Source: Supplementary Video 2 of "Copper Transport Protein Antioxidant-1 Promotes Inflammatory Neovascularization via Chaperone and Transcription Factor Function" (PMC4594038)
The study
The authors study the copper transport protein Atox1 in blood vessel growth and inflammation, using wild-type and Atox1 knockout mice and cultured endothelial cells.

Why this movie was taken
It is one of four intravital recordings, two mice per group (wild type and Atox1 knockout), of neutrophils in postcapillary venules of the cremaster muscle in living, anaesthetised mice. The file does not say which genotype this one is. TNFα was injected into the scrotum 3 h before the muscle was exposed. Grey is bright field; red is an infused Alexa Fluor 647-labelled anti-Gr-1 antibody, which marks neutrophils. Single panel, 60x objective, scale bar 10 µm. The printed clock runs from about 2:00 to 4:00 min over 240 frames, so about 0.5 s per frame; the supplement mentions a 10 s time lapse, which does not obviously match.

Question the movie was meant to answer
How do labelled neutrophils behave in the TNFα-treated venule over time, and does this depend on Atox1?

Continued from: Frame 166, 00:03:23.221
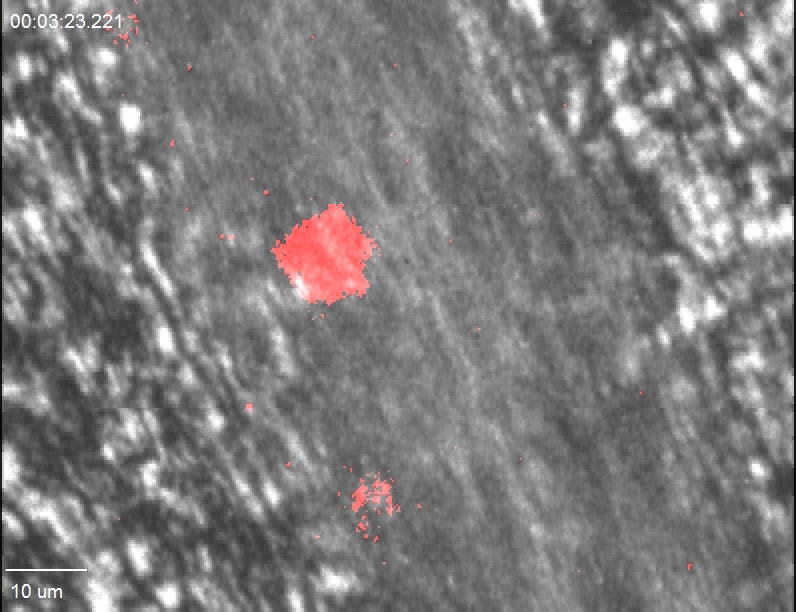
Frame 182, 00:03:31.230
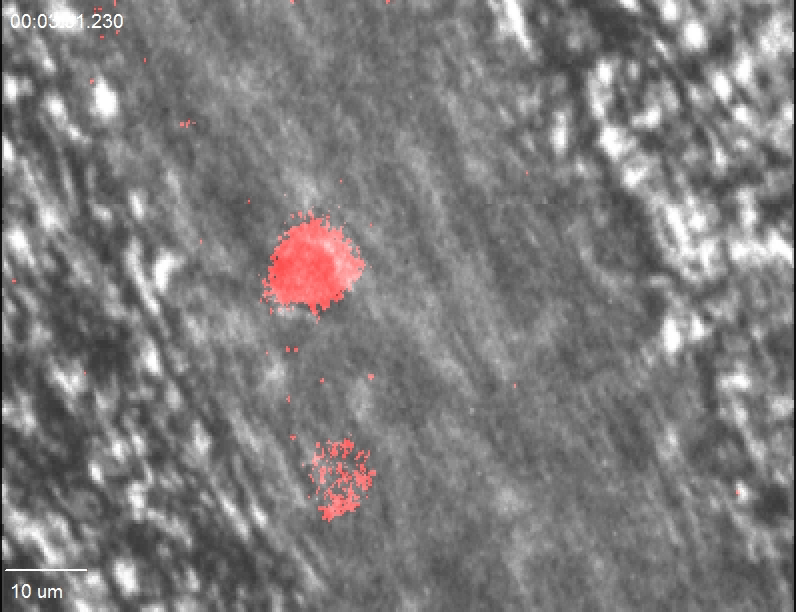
The endothelium holds its two neutrophils differently in this interval. The bright one, about 53 s after it stopped sliding, shifts about 2 µm toward the left wall, roughly half of it explained by slow tissue drift, so it remains arrested with at most a small crawling step. Its angular corners give way to a rounder, fuzzier edge, so no lasting lamellipod formed, although focus may contribute.

The lower neutrophil is no longer stationary. It moves about 4 µm, mainly downstream, mostly at about 1 µm/s between 3:26 and 3:29, then nearly stops. The tissue drifts slightly the other way, so tissue motion does not explain it. Some bonds may be giving way while others re-form, as in slow rolling, but downstream crawling is possible. My earlier reading of stable arrest for this cell therefore no longer holds throughout.

Near the right wall, a faint neutrophil rolls about 32 to 34 µm downstream in roughly 4 s. It slows from roughly 7 to 6 µm/s, then speeds up to about 14 and is gone by the end, probably out of the field. Its selectin tethers probably loosened before integrins could arrest it. None visibly crosses the wall.

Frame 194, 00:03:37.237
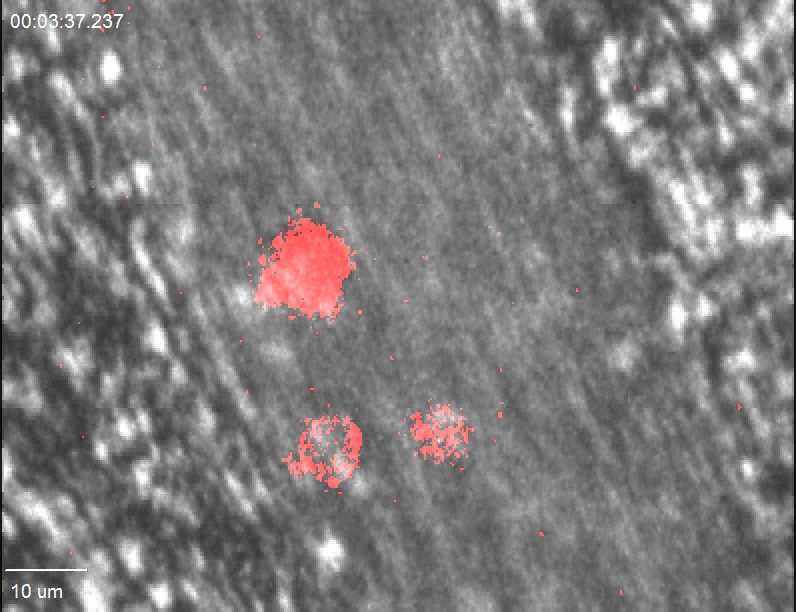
The endothelium slows a new arrival without stopping it, while keeping the two neutrophils it already held. The newcomer enters from upstream at about 3:35 and rolls some 19 µm in 2 s, speeding up from roughly 7 to 12 µm/s. It passes the lower neutrophil about 14 µm to its side, so the two do not touch. Its selectin bonds are probably few and short-lived, leaving integrins little chance to engage.

The bright neutrophil ends within about 1 µm of where it began, about 59 s after it stopped sliding, supporting β2-integrin arrest. Its outline fluctuates but forms no lasting front.

The lower neutrophil slips a further 4 µm or so, downstream and slightly toward the left wall, in small steps. The walls only lurch and return, with little lasting shift, so this is the cell's own motion over the endothelium. It strengthens the case that its bonds are giving way and re-forming, though downstream crawling would look similar. Its Gr-1 signal again outlines a ring, fitting a surface antigen. No neutrophil visibly crosses the wall.

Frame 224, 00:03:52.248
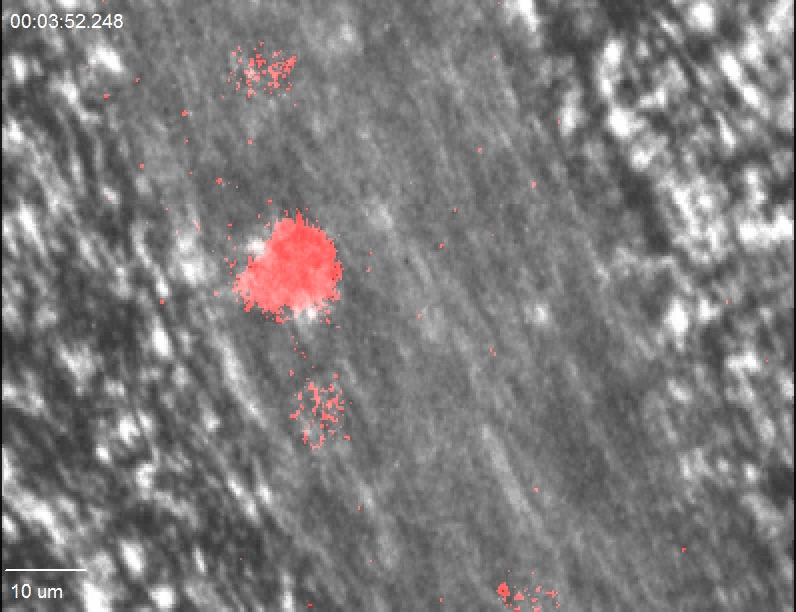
The endothelium nearly stops the newcomer, then loses it. It brakes from about 13 to 3 µm/s within 1.5 s, and to about 1 µm/s as it comes alongside the bright neutrophil. It then overlaps that cell's edge from about 3:46 to 3:48 while speeding up to nearly 5 µm/s, slows again to 2 to 3, and leaves at about 5 to 6 µm/s. Its bonds were therefore stronger than I suggested, though integrins evidently did not lock. Braking starts some 15 µm from the bright cell's centre, before visible contact, so endothelial selectins are likelier causes than cell-to-cell capture; adherent leukocytes also reshape nearby flow in other venules (PMC6828708). A thin Gr-1 bridge at 3:49, during the second slowing, may be a membrane tether, but chance overlap could mimic it.

The bright neutrophil, about 74 s after it stopped sliding, shifts nearly 2 µm toward the left wall. A lobe persists on that side, so it is probably crawling across the flow.

The lower neutrophil slips about 3 µm downstream in 2.5 s, then only about 2.5 µm in 12 s, suggesting stepwise bond failure. Another neutrophil at the upstream edge appears slow, but is cut off. None visibly crosses the wall.

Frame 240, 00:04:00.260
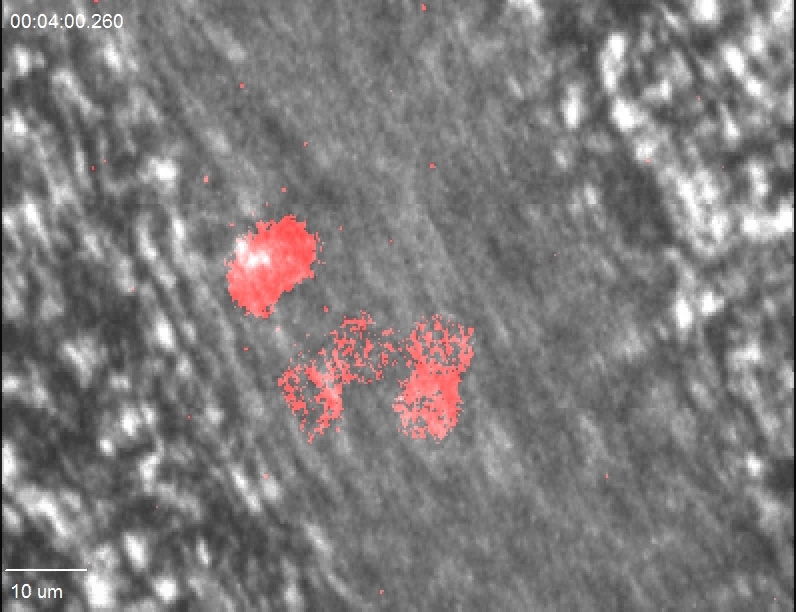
The endothelium receives a small burst of rolling neutrophils but arrests none of them. The upstream-edge cell, which I called slow, moves unevenly, averaging about 5 µm/s and then slowing to 2 or less, and another behind it closes the gap from about 10 to 7 µm. Together they then speed up to nearly 8 µm/s, so their selectin bonds are probably failing before integrins lock; apparent contact does not prove they are joined.

A third, faint neutrophil draws past the lower one, overlapping it without being caught. The lower cell slips only about 2 µm, partly with the tissue.

The bright neutrophil, about 82 s after it stopped sliding, shifts another 2 µm toward the left wall, mostly between 3:56.5 and 3:59. Its rear edge advances nearly 2 µm and its front about 1 µm, as if the rear follows the earlier lobe. The walls show no lasting shift of that kind, so this strengthens the case for slow, integrin-dependent crawling across the flow.

No neutrophil visibly crosses the wall by the movie's end, and this venule alone cannot reveal Atox1's effect.

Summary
TNFα-treated endothelium sorts neutrophils by bond strength: in other venules, selectins support rolling, then β2 integrins gripping ICAM-1 stop cells, which crawl and may cross the wall. Here all but the last step appear to varying degrees. One neutrophil brakes from about 2.4 to under 0.5 µm/s between 2:00 and 2:20. Another skips in at up to about 30 µm/s, halts abruptly near 2:31, slides some 7 µm further at about 1 µm/s until 2:39, and then stays bound to the end, about 82 s, if it is one cell through the focus jumps around 2:35.

From about 2:48 this cell spreads and crawls some 12 to 13 µm across the flow toward the left wall, at about 0.17 µm/s, moving 3 to 5 µm upstream on the way before drifting back. Both walls lurch together about 2 µm every few seconds but return, and the neutrophils' recorded positions do not follow, so wall motion does not explain the path. The lower-left neutrophil creeps only about 5 to 7 µm until 3:26, then slips some 14 µm downstream by 4:00, most of it by 3:42. Other neutrophils roll through at about 1 to 14 µm/s, including a burst after 3:52. None visibly crosses the wall.

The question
The movie answers the question partly. It shows behaviour: transient rolling, slow sliding into arrest lasting over a minute, crawling, and slow slip downstream (compare 2:54, 3:23 and 4:00). No transmigration is visible, though two minutes of bright field at changing focus could miss it, and exited cells may not carry the infused antibody.

It does not answer whether this depends on Atox1. The genotype is not given, and one venule, about 100 by 75 µm, offers no comparison; the frames checked from the other three recordings carry no genotype label either. Whichever genotype this is, its endothelium can slow and arrest some neutrophils. An Atox1 effect would need rolling speed, flux and adherent cells per vessel area, with matched shear and blood counts, across mice of both genotypes.

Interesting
First, the arrested neutrophil moves mostly across the flow (2:48 to 4:00), with its front advancing before a rear bulge retracts near 3:00. It may be searching for an exit site. In other cremaster venules neutrophils crawl at about 10 µm per minute, mainly with or across the flow (PMC4007766), and this mechanically guided crawling needs Mac-1 and Vav1 (PMC3603207). Confidence is fairly high for the motion, moderate for the purpose. Labelling endothelial junctions, blocking Mac-1 and varying flow would test it.

Second, the lower neutrophil goes from near-holding to stepwise downstream slip (3:26 to 4:00). Integrin grip may be reversible, or it never fully engaged. Confidence is fairly high for the motion, low for the cause. Integrin-activation reporters, LFA-1 or E-selectin blockade, and a junction label would help.

Third, a roller slows from about 13 to 1 µm/s as it nears the arrested neutrophil, then speeds up in two steps (3:37 to 3:52). A local selectin-rich patch, flow disturbed by the arrested cell or neutrophil-to-neutrophil tethering could explain it. Confidence is low, from one pass. Mapping many roller tracks against E-selectin labelling and tracer-bead flow, with and without L-selectin or PSGL-1 blockade, would separate these.

